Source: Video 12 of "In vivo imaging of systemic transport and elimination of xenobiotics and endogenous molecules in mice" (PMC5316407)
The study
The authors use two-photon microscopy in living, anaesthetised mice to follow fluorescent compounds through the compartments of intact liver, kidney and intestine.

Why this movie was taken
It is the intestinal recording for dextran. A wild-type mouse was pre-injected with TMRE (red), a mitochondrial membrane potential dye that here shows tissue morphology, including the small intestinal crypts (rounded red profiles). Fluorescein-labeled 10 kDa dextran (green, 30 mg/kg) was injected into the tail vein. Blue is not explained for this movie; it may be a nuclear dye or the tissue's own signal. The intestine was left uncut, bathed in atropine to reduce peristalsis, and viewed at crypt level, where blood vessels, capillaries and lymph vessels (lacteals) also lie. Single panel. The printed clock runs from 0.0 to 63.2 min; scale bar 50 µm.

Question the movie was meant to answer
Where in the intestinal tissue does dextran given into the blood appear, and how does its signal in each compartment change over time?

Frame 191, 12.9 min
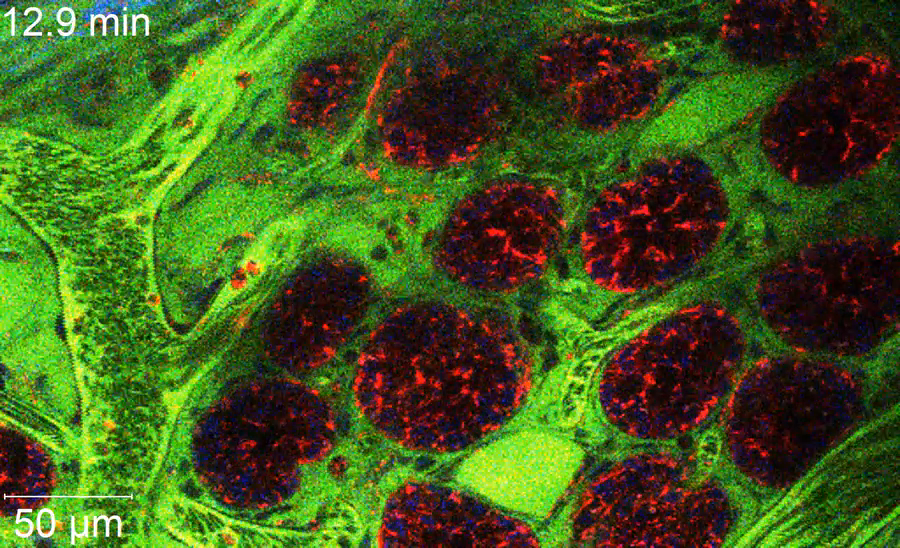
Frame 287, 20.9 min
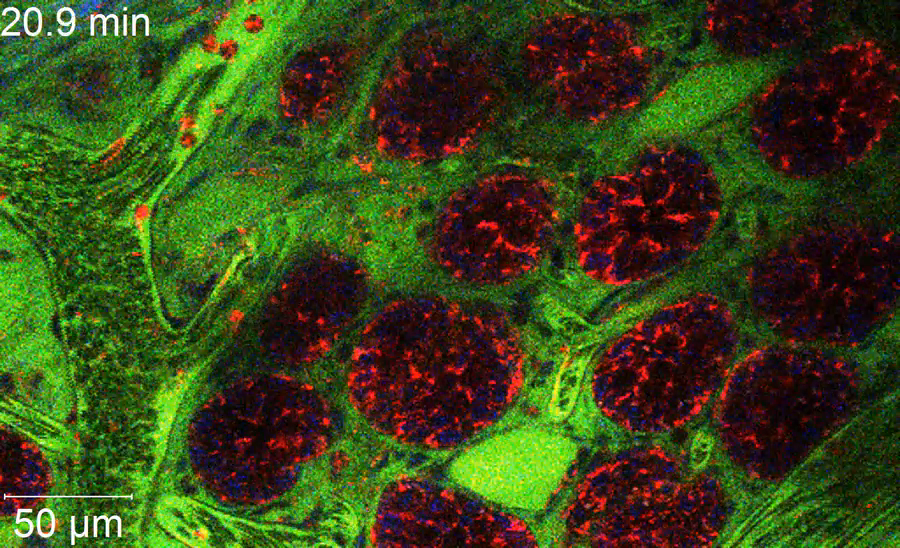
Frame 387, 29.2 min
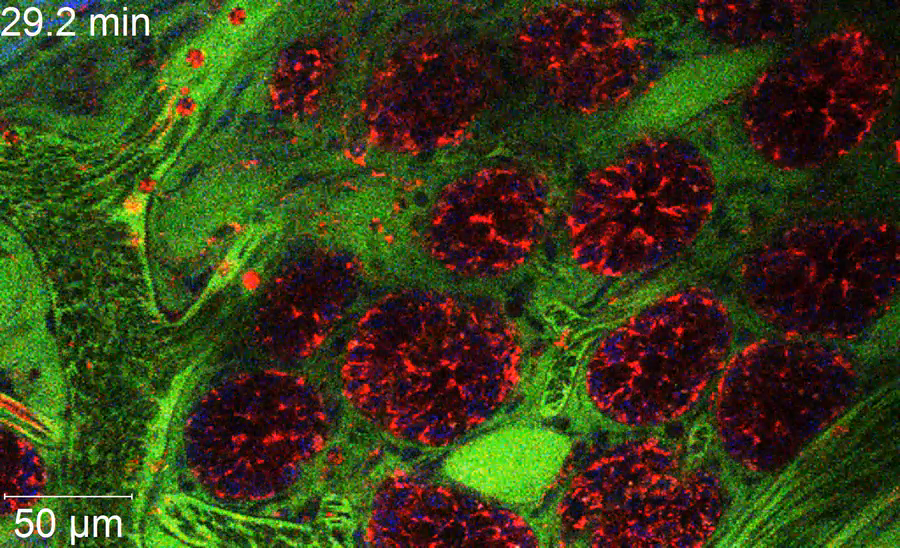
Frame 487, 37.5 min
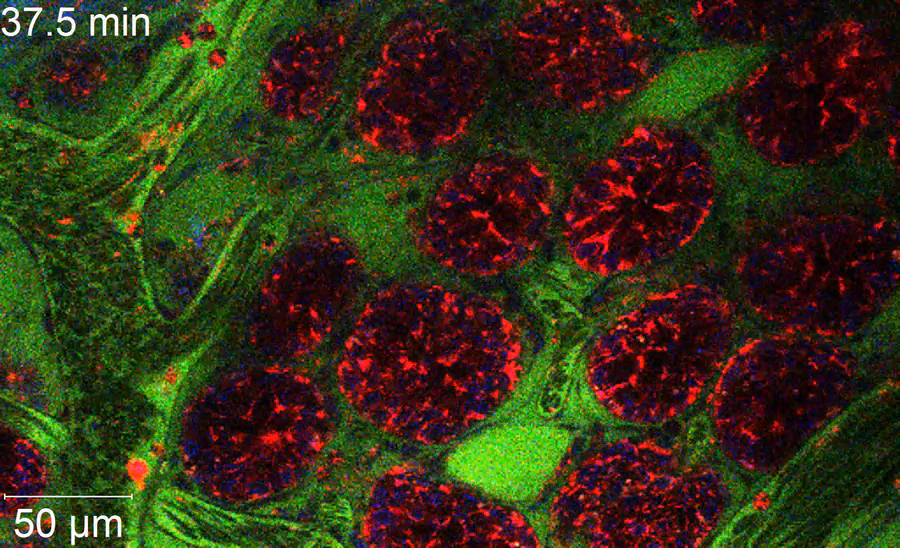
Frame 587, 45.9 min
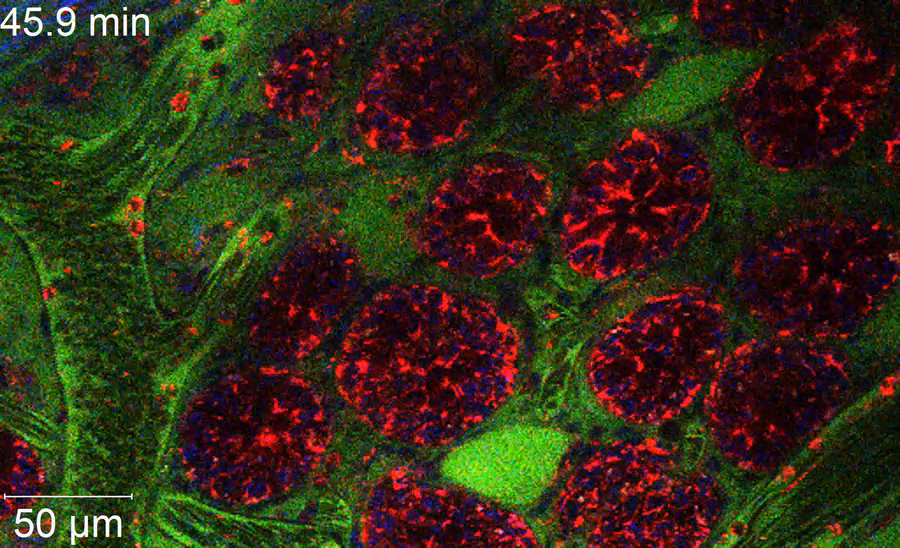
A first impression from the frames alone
Two kinds of smooth fluid-like space with different dextran kinetics: spaces between crypts peak later and hold tracer longer than islands beside the venule. Seen: the islands beside the trunk and the two spaces between crypts all fill with even signal by 4.5 min. The islands peak near 6 min and fade to about a third to two fifths, whereas the two crypt spaces peak near 10 min, end near half, and the lower one outshines most plasma from about 20 min. Both crypt spaces fade nearly in parallel and keep sharp outlines. Established: lacteals take up interstitial macromolecules, and slow lymph flow would prolong retention. Inference: the crypt spaces could be lymphatics with nearly stagnant lymph, perhaps slowed by atropine or anaesthesia, or poorly exchanging fluid pockets; the islands exchange quickly because they adjoin the venule. Similar texture therefore does not mean the same compartment.

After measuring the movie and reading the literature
Fluid spaces between gut crypts hold dextran longer
In one movie of a living mouse gut, two of two fluid spaces between crypts, one of which the authors call a lymph vessel, kept injected dextran longer than three of three smooth areas beside a large blood vessel, for reasons the movie cannot show.

Dextran injected into blood soon fills the tissue around the crypts. A polygon and a spindle between crypts, and three islands beside the branching venule, look alike once filled. Are they one kind of space? This is one mouse, one movie and one plane, with no lymphatic marker, z-stack or flow test, so only emptying can be compared; cause and identity stay untested.

Emptying differs. After drift tracking, green left at an hour relative to ten minutes is 0.73 and 0.52 in the two crypt spaces, and 0.33-0.36 in all three islands, without overlap. A registered ratio map shows the crypt spaces as separate bright patches. Stroma is 0.29-0.34 at three of four places and 0.44 just above the polygon.

Part of the polygon's persistence is instrumental. Its green is compressed: pixel spread collapses to 8 grey levels, and bleed-through into red keeps changing while green barely does. In red it falls to 0.45. The spindle is not saturated, still holds about half, and gains threefold on the stroma beside it.

Several measurements go against a clean split. Red ranges of the classes touch. Peak time does not separate them: only one of three islands peaks near 6 min in both channels, and island A peaks in red as late as the polygon. Filling times overlap, island A's red half-life (39 min) is nearer the polygon (48) than the other islands (25-27), and island A also gains on right-hand stroma.

Two islands hold round dark cells the reader did not list. Early on these rearrange within ten seconds while stroma stays fixed; later the evidence is weak. Loose interstitium and cell-carrying lymphatics both remain possible. That islands clear fast because of the nearby venule is not supported, since stroma away from the trunk also clears.

In the other intestinal movie, with CLF, two of three dark between-crypt profiles fill at 3.3 and 4.3 min against 1.5 min in blood; the third behaves as a vessel. It is too short to test retention and offers no islands.

The paper already marks the polygon-like space as a lacteal and plots its peak near 10 min, with a 35 min half-life. New here are the spindle, the islands and the saturation check. The published plateau near 4,000 may sit at a 12-bit ceiling; that is inference.

Best reading: slowly draining between-crypt lymphatics beside tissue-like fluid areas. An atropine effect is only plausible from a review. A lymphatic reporter, unsaturated stacks and photobleaching recovery would test this.

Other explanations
1. Saturation makes the polygon look slow. Partly true: it flattens the plateau and inflates about 0.45 to 0.73. It cannot explain the unsaturated spindle. As sole cause, 0.1.

2. Focus or depth drift. Tissue moved up to about 25 px and crypt outlines changed. Spindle against adjacent stroma argues against it, but unequal z change cannot be excluded without a stack. As main cause, 0.2.

3. Islands A and B are cell-carrying submucosal lymphatics. For: rearranging cells in smooth fluid early, and a thin curved boundary. Against: cells still in the same place at about 58 min, no directed flow seen, weak evidence of rearrangement later, and z jitter could mimic it. 0.3.

4. Islands are loose or oedematous interstitium with wandering cells. For: green fade 0.33-0.36 is close to three of four stromal places (0.29-0.34). Against: island A gains on right-hand stroma. 0.5.

5. Crypt spaces are blind fluid pockets or tissue gaps. For: no cells, no visible flow. Against: sharp lumen, CLF filling, authors' label. 0.3.

6. Dextran binding or selective photobleaching: not tested, no specific evidence; 0.05.

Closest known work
PMC5316407 (opened, nearest): same movie, same polygon, slow lymphatic dextran peaking near 10 min. What is left as new: the spindle behaves similarly, three islands fade more, two islands hold cells that rearrange early, and the polygon's green is compressed.

PMC8534149 (opened, passages): review; lacteals merge at the villus base into a submucosal network, and gut smooth-muscle activity makes lymph drainage pulsatile. No such dextran comparison in the passages read.

PMC5341010 (opened, passages): commentary restating capillary-to-lymph imaging.

PMC8341626, PMC7428020, PMC6297147 (search openings only, not opened): negative-contrast tracer imaging; lacteal structure; lipid uptake. Choe et al. 2015 is known only through the source paper; a title search did not return it.

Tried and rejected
Dark-spot counts late in the movie: stromal controls gave similar counts and step sizes, so late motion is not claimed. Pattern correlation separates islands from controls clearly only early; later island A is flat and a control falls more. A mid-field stroma window jumped at 30 min and was dropped as misplaced. Red fade left of the polygon (0.60) runs against faster stroma; TMRE from the crypt may contaminate it, untested. The trunk-edge trace mixes plasma and red cells, so brightest pockets were used. Ten literature searches gave no paper comparing such compartments. The a check script stopped at the last frame; only its values up to 37.5 min are used.

